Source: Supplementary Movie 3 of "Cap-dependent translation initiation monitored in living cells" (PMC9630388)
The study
The authors tag translation initiation factors, including the mRNA cap-binding protein eIF4E, and use fluorescence spectroscopy and single-particle tracking to follow how they move in living fibroblasts and neurons.

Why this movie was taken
It is one of a set on dissociated primary neurons (rat hippocampal, according to the matching figure) expressing Halo-eIF4E. Here the neurons were activated by TTX withdrawal: the sodium channel blocker tetrodotoxin was applied for 16 h, then washed out. Companion movies show neurons kept in TTX and neurons activated with the mTOR inhibitor torin-1. There is one greyscale panel; bright spots are Halo-eIF4E labelled with the dye JF646, in dendrites. The printed clock runs from 00:00:00 to 00:16:38, which fits 1 s per frame, but the matching figure reports tracking at 100 Hz, so the true frame interval is unsure. No scale bar is visible in the frames supplied.

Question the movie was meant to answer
How do individual eIF4E molecules move in the dendrites of activated neurons, and how does this compare with the other conditions?

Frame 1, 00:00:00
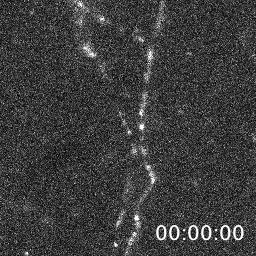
The neuron's thin processes, taken here as dendrites, carry their own translation machinery, so proteins can be made near synapses far from the cell body. The labelled component is eIF4E, which binds the mRNA 5′ cap and, with eIF4G and the helicase eIF4A, helps recruit the ribosome. In other work, hypophosphorylated 4E-BPs hold eIF4E away from eIF4G, and mTORC1 phosphorylation releases it. TTX silences action potentials; washing it out lets firing resume, which should favour initiation. The experiment reads this through mobility: free eIF4E should diffuse quickly, whereas eIF4E on a large mRNA–protein complex should slow or appear confined.

At the start, Halo-eIF4E is distributed unevenly along at least two slender processes. The longer one, which bends sharply partway along, holds compact bright spots joined by fainter, continuous signal; its neighbour is dimmer and patchier. The compact spots are probably slow eIF4E, perhaps in mRNA granules, though several molecules within the same diffraction-limited spot would look similar. The diffuse stretches probably reflect faster molecules blurred during the exposure, or overlapping ones. The neuron has already been through TTX washout, but a single frame cannot show binding, motion or active translation; those readings depend on how long each spot persists and how far it moves.

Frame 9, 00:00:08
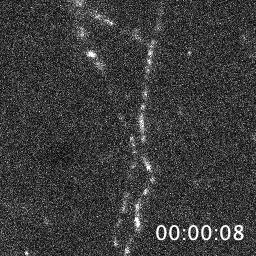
Within these fixed dendrites, part of the eIF4E population exchanges positions while another part stays put. Both processes keep their course, bend included, while much of the signal inside them rearranges. On the longer dendrite, the compact spot well above the bend has given way to an elongated streak, and the neighbour's smaller patches sit at new places along its length. Such streaks probably come from eIF4E diffusing along the narrow cytoplasm during an exposure, though several nearby molecules, or dye blinking and bleaching, could also redraw the pattern.

A slower fraction probably coexists with it. A spot just above the bend keeps its place, the shaft beyond the bend stays bright, the neighbour's brightest patch hardly shifts, and signal recurs at that process's far end, as expected if eIF4E were held in large mRNA–protein complexes. Other molecules could also pass through the same places. A steady spot lying outside the dendrites is probably label stuck to the glass, so persistence alone does not prove mRNA binding. At 100 Hz this interval would be only about 80 ms, so the uncertain frame rate prevents a diffusion estimate.

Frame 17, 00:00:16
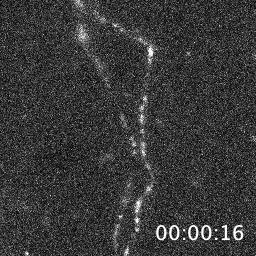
EIF4E keeps redistributing along the dendrites, and its route now shows more of the neuron's layout. Labelled eIF4E fills an oblique process almost continuously up to where it meets the long dendrite, and a compact bright spot sits at that meeting point. The segment that continued straight on beyond it has faded from view. This could be a branch point or two neurites crossing; eIF4E passing from one to the other is not shown.

Compact spots last for different times. On the neighbouring process, the brightest spot dims and its signal spreads along the shaft before the spot is lost, consistent with eIF4E release or dispersal, though bleaching of some molecules would look similar. The spot just above the bend holds its place at first, then fades, which weakens the idea of lasting retention there. Farther along, signal persists at one site while a brighter patch forms beside it, so a slow, probably complex-bound fraction remains plausible but unproven.

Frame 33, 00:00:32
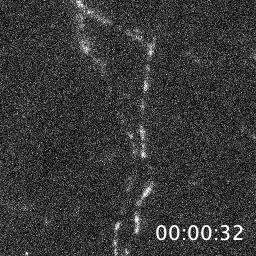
EIF4E keeps turning over along most of the dendritic shaft, with no consistent direction of travel. The stretch just past the meeting point, nearly empty before, fills with beaded signal and then breaks up again, while the shaft above the lower bend loses its signal by the end. Such gaps are therefore probably places with few labelled molecules at that moment, rather than barriers in the cytoplasm. This back-and-forth filling fits diffusion better than sustained motor-driven transport, though individual molecules cannot be followed through so crowded a process.

A few places are exceptions. At the meeting point eIF4E signal stays throughout, alternately compact and drawn out along the shaft, and ends dimmer. Beyond the lower bend, two closely spaced spots keep their places on the shaft, and so does a small spot on the neighbouring process where it runs beside the long dendrite. Slow mRNA–protein complexes may linger at these sites, but a larger cytoplasmic volume or overlapping neurites would also keep the meeting point bright.

An isolated spot outside the dendrites near that point stays put but is dark at the end, by blinking, bleaching or detachment, a reminder that disappearance alone does not show release from mRNA.

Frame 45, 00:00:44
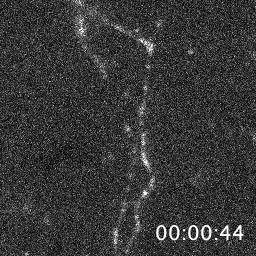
EIF4E re-enters the stretch of dendrite above the lower bend that it had left, which supports the earlier reading that the gap was a chance shortage of labelled molecules, not a barrier. The stretch stays nearly empty at first, carries faint signal partway through, and is filled around the bend by the end, while the shaft just past the meeting point thins out. Diffusion along the shaft would produce this uneven refilling, though no single molecule can be followed across.

Just below the bend, eIF4E persists throughout, changing from a streak to a more compact spot. Some is probably slowed in larger mRNA–protein complexes, but successive molecules passing through would look similar. The meeting point also stays occupied and brightens again.

The neighbouring process probably does not end where earlier notes placed its far end: faint, intermittent eIF4E beyond it traces a path alongside the long dendrite, with one spot recurring near the same place.

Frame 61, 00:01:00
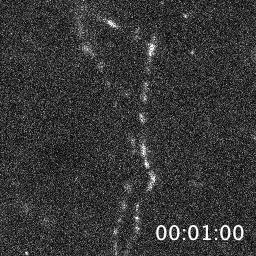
EIF4E is still exchanging rapidly along the dendrites, and this weakens one candidate holding site. The compact spot just below the lower bend spreads into continuous signal through the bend, fades, and leaves a gap, so eIF4E was not lastingly retained there; diffusion away or bleaching could each explain the loss. Just above the bend, signal recurs around the same place and sharpens into a compact spot, with a second appearing nearer the bend. Slow mRNA-bound eIF4E is possible, but so is replacement by new molecules.

The oblique process drains from near-continuous signal to one short streak, while the meeting point stays bright. Faint eIF4E also returns on the segment running straight beyond it, so that neurite had probably been short of labelled molecules, not lost.

On the neighbouring process, eIF4E appears in spots past its former visible end, supporting the view that it continues alongside the long dendrite.

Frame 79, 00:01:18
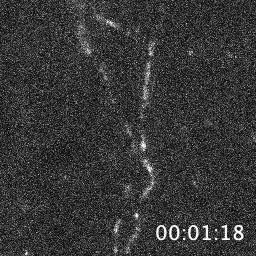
EIF4E continues to exchange, and the strongest accumulation, at the lower bend, proves temporary. Signal there condenses into a bright spot, shifts slightly past the bend, then spreads along the shaft, ending as a thin, nearly continuous line around the turn. Several molecules meeting by chance and diffusing apart would produce this; release from an mRNA–protein complex is possible, but cannot be told apart here.

The meeting point stays bright and compact at first, then fades while the shaft just past it fills, consistent with eIF4E dispersing along the shaft, though bleaching could contribute. Better retention candidates are the two spots beyond the lower bend and the small spot on the neighbouring process, which keep their places while the signal around them changes. Above the bend, signal also recurs around one place, sometimes stretched into a streak, but less steadily. Slow complexes could hold eIF4E at each site, as could a locally wider shaft.

The neighbouring process briefly shows a dotted eIF4E trail right up alongside the long dendrite, strengthening the case that it continues beside it.

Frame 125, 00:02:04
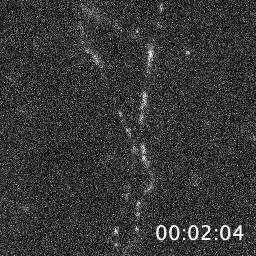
EIF4E along the long dendrite gathers into separate clusters that keep re-forming at new sites, so most of the labelled pool is still mobile. The shaft past the meeting point goes from a streak to a row of beads, then two compact spots, and ends as two streaks with a gap between. Diffusing molecules meeting by chance could do this; brief binding to mRNA complexes is also possible.

At the lower bend, eIF4E stays concentrated for most of the interval, shifting slightly, then thins out. Beyond it, the two spots on the shaft still hold their places, which makes them stronger retention candidates than the site above the bend, where the neighbouring process passes very close and overlapping signal could contribute. That neighbour keeps its own small spot, and now shows faint eIF4E down to the long dendrite and on a line beyond it, so the short lower process is probably its continuation.

The isolated spot outside the dendrites keeps going dark and returning, so dye blinking or new label sticking there is likelier than permanent bleaching.

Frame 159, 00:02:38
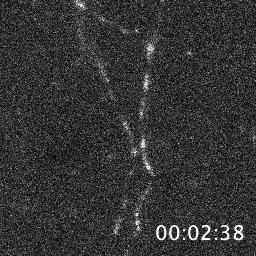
EIF4E keeps moving through most of the dendrites, but it stays at a few places. On the long dendrite's middle stretch, two compact spots give way to a nearly continuous line, then a gap opens and partly refills, as expected if most molecules diffuse. The lower bend brightens twice and then empties, while the shaft just above it stays occupied, alternating between compact spots and streaks. Beyond the bend the two held spots remain, and around 00:02:20 the farther one shifts along the shaft toward its partner and settles there. Movement along the dendrite suits eIF4E on a slow complex inside the shaft better than label stuck to the glass.

On the neighbouring process, eIF4E holds at one small site beside the long dendrite, resolved from the signal there. Overlap therefore cannot explain all of the long dendrite's persistence, as the last note allowed. Slow mRNA–protein complexes could hold eIF4E there, but local widening and repeated visits remain possible.

The meeting point regains a compact spot and keeps it to the end, as the oblique process shows a thin eIF4E trail leading toward it. This restores it as a candidate for slowing, though a branch or crossing with more cytoplasm would look similar.

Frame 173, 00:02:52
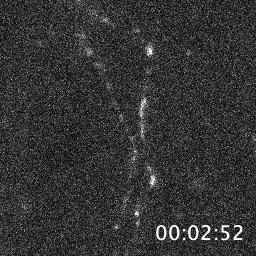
EIF4E still moves through most of the dendrite, but its persistence now separates the candidate holding sites. Past the meeting point, the main accumulation shifts stepwise down the long dendrite, first a streak near that point, then one at mid-shaft that splits into two compact spots and merges again. This could be a group of molecules drifting by diffusion or slow transport, or different molecules appearing in sequence.

The site above the lower bend empties, which weakens the earlier case for lasting retention there, while eIF4E gathers into a compact spot at the bend. The meeting point keeps its compact spot even as the shaft just past it drains, so slow mRNA–protein complexes there become more plausible, although a crossing or a local widening still fits.

The neighbouring process's small site also stays occupied, then dims and spreads. Faint eIF4E below it leads toward the short lower process, strengthening the reading that this is one continuous neurite.

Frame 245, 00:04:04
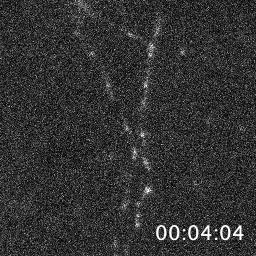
EIF4E spreads out of its brightest clusters, yet it does not leave the best candidate holding sites. The meeting point dims as its compact spot gives way to a curved streak and then a beaded line, but weak signal stays just past it, so only part of that accumulation was temporary. eIF4E at the lower bend goes from a spot to a gap, then to a thin line around the turn, and regathers as a spot by the end. Diffusing molecules would keep redrawing the dendrite this way, with brief binding adding pauses: above the bend, one compact spot stays still from about 00:03:16 to 00:03:36 and then moves off.

The two spots beyond the bend hold their places throughout, and so does the neighbouring process's small spot beside the long dendrite. These are the better candidates for slowing; a local widening remains possible.

eIF4E repeatedly outlines the oblique process curving into the long dendrite, with no trail continuing on the far side. That favours a branch over a crossing.

The isolated spot outside the dendrites vanishes and returns slightly displaced, so different or loosely attached label is likelier than one fixed, blinking dye.

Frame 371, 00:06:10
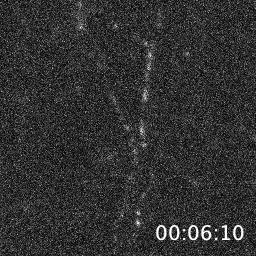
EIF4E is still exchanging along most of the long dendrite, and the two held spots beyond the lower bend stand out as the shaft around them empties. The meeting point goes from a bright spot to a streak reaching into the straight arm, and around 00:05:20–00:05:50 eIF4E moves up that arm as a compact spot. The point itself disperses into a thin beaded line and later regathers only briefly. The bend fills and then nearly empties, while the two spots beyond it persist with only small shifts along the shaft. Slow mRNA–protein complexes could produce this; a local widening would not so easily explain compact spots that shift.

The neighbour's small site beside the long dendrite also stays occupied throughout. It is brightest around 00:05:00–00:05:20, when another spot travels down the neurite onto it, so part of its brightness is passing eIF4E. eIF4E briefly outlines that neurite almost continuously, then leaves a short, dim streak; diffusion or bleaching could explain the loss. Its signal traces up toward the region where the oblique process begins, so the two may share a parent or merely overlap there.

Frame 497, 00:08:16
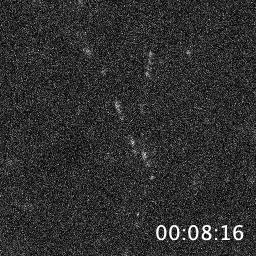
As the mobile eIF4E thins out, molecules that stay put stand out more clearly. Of the two spots beyond the lower bend, the nearer creeps toward the bend, returns and dims, while the farther stays to the end, fainter; a third spot joins them for part of the interval. Two new held spots appear: one at the lower bend from about 00:06:54, and one on the shaft past the meeting point from about 00:07:22, where the beaded chain has thinned to a short streak. Slow mRNA–protein complexes could hold all of these. In other work, most β-actin mRNA–protein particles in dendrites are stationary, 82% in stimulated and 88% in unstimulated neurons (PMC10946522), but no mRNA is labelled here. The labelled pool is probably shrinking by bleaching; this is no evidence of falling translation.

Not all the remaining eIF4E is held. It reappears just above the bend as a moving spot, and brightens along the neighbouring process where the two neurites run closest; passage between them is not shown.

At the meeting point, eIF4E briefly marks both upper arms joining the shaft, supporting a branch. The neighbour's trail still leads up toward where the oblique process enters view, so a shared parent stays possible but unproven.

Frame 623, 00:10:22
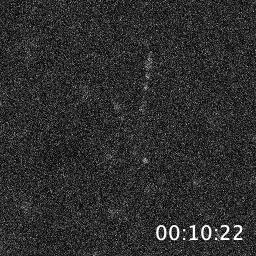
One eIF4E particle can now be followed as the crowd thins. Above the lower bend, a compact spot wanders up and down the shaft, reaching the bend and turning back, with no break that would suggest separate visits. Its steps vary and reverse, as expected of a slowly diffusing molecule or complex. A second spot runs close to it for a time, so the two could have exchanged identities.

Past the meeting point, another spot does not move at all, so held and mobile eIF4E share one shaft. Around it, eIF4E arrives from both directions, and the stretch ends as a beaded chain reaching further down the long dendrite. Bleaching cannot explain such refilling; diffusion from neighbouring cytoplasm can.

Beyond the bend, the nearer held spot is lost by about 00:09:00 and the farther one about a minute later. The neighbouring process briefly fills with a nearly continuous eIF4E trail and brightens beside the long dendrite, then fades to faint patches. Its small fixed spot remains, but drops to about half its brightness near 00:09:15, as when one of a few dyes bleaches or one molecule leaves. None of this fading shows that initiation stopped.

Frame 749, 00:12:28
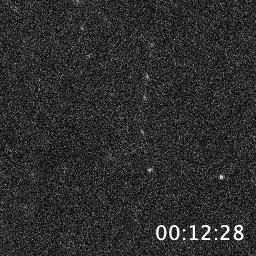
The labelled eIF4E pool has thinned, probably through bleaching, so slow molecules or complexes are easier to separate from the mobile background. On the long dendrite, the beaded chain past the meeting point resolves into two compact spots. The upper one, already in place before, does not move; the lower one shifts slightly down the shaft and then stays nearly fixed from about 00:11:04 to the end. Both are followed almost without a break, so one lasting occupant is likelier than successive visitors. This is strong evidence for slow eIF4E, perhaps on mRNA–protein complexes, but at 100 Hz the lower spot's stay would last only about a second.

Around the lower bend, eIF4E moves differently. The wandering spot goes down past the bend, lingers there around 00:11:20, then comes back above it by about 00:12:10. A full reversal suits a slowly diffusing complex better than sustained one-way transport. Late on, a second spot parts from its path and moves up the shaft, either a molecule separating or another passing by.

The neighbouring process's small spot, fixed in place until now, is nearly gone by the end. A bright spot appearing well outside both dendrites is probably stray label.

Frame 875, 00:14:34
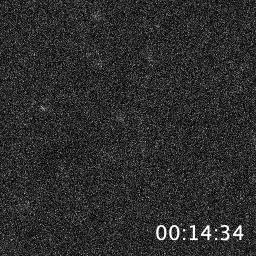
EIF4E is lost from its last clear sites one after another. On the long dendrite, the upper held spot keeps its place until about 00:13:32, then falls to less than half its brightness and stays faint to the end. The lower one makes a small shift along the shaft and disappears at about 00:14:08. Slow binding in mRNA–protein complexes would explain both stays, and the partial drop suggests that the upper site held more than one label.

The wandering eIF4E spot keeps moving between the shaft above the lower bend and just past the bend, with no net progress, and vanishes at about 00:14:02. Returning repeatedly within one short stretch suits confined diffusion better than directed transport. Its sudden end, and those of the held spots, are what bleaching of one or a few dyes would look like, although a molecule leaving the focal plane is possible; they say nothing about whether initiation has stopped.

The neighbouring process has lost its fixed spot, but eIF4E returns there as a spot, then a short dotted trail, and remains as a faint patch. The bright spot outside the dendrites disappears while others appear briefly elsewhere, consistent with transient stray label.

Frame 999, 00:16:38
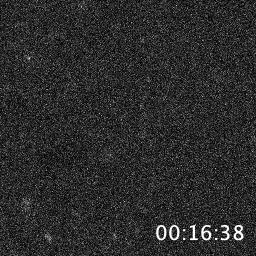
Labelled eIF4E has become too sparse to outline the dendrites in single frames. Bleaching is the likeliest reason, because the signal has thinned everywhere over the movie; this does not mean the neuron has lost eIF4E or stopped initiating. The last held site on the long dendrite, past the meeting point, keeps a faint signal until about 00:16:02. On the neighbouring process's upper shaft a faint patch sharpens into a small spot by 00:15:16 and then fades. A few surviving or newly un-blinked molecules could do this, as could a slow complex.

A much brighter compact spot turns on and off several times at one place between about 00:14:42 and 00:16:08. It lies just beside the long dendrite, clear of the shaft, so blinking label on the glass is likelier than bound eIF4E. Recurrence at one place is therefore weak evidence of mRNA binding on its own. Stronger evidence comes from spots that stayed on the shaft and shifted slightly along it.

Overall, the movie supports a mobile eIF4E pool together with a few slow or held molecules; any effect of activation needs tracking and the companion conditions.

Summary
Dendrites make proteins locally, and eIF4E helps start this by binding the mRNA cap and, with eIF4G and eIF4A, recruiting the ribosome. In other work, mTORC1 frees eIF4E from 4E-BPs (PMC6232926); TTX washout should favour this, but the movie does not show it. Here eIF4E appears as compact spots and streaks along narrow neurites (00:00:00). Most of the pattern is redrawn within about ten frames while the neurites stay in place: by 00:00:44 eIF4E fills the oblique process up to the meeting point, and by 00:02:38 it has formed new clusters along the long dendrite. Diffusion explains most of this. A minority stays put: two spots beyond the lower bend last from the start to about 00:09:00 and 00:09:58, and a small spot on the neighbouring process lasts to about 00:12:20. As the pool thins, a spot past the meeting point holds from about 00:07:22 and one particle wanders near the lower bend until 00:14:02. At 00:16:38 the neurites are essentially dark. Bleaching probably dominates this decline, which says nothing about loss of eIF4E or of translation.

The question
The movie answers this partly. Dendritic eIF4E redistributes without a consistent direction, which suits a mostly mobile pool better than sustained one-way transport. Beside it are two slower behaviours: held spots that shift little, and a particle followed almost continuously from about 00:07:36 to 00:14:02 that passes the lower bend and comes back. Early crowding, blinking and close neighbours prevent firm identification of single molecules. No scale is given, and this clock and those of the companion neuron movies advance one second per frame, so they may simply count frames; real diffusion coefficients cannot be read here. Long-lasting signal at fixed places also appears in the TTX and torin-1 movies, so retention as such is not specific to activation. What activation changes needs tracking across conditions.

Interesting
First, two spots beyond the lower bend stay close together for more than half the movie, and one steps toward the other near 00:02:20. Movement along the shaft argues against label on the glass. They may be eIF4E on stationary mRNA–protein complexes, which are common in dendrites (PMC10946522). Confidence is moderate for slow eIF4E and low for mRNA. The neighbour's perfectly fixed spot is weaker evidence, since stuck label looks the same. Test: co-image mRNA, a volume marker and a cap-binding mutant of eIF4E.

Second, the two arms at the meeting point fill unequally: the straight arm is brighter at 00:00:00, the oblique one at 00:00:44. The change is clear, but its cause is not. eIF4E may exchange through a branch, or each arm may fluctuate independently. Test: photoactivate eIF4E in one arm and outline the membrane.

Third, labelled eIF4E is lost unevenly. At 00:08:16 the lower neurites are almost dark while the middle stretches keep signal. Slower molecules or supply from neighbouring cytoplasm might sustain these stretches, though uneven illumination could do the same. Confidence is low to moderate. Test: map the illumination, then compare with free Halo and with local bleaching recovery.

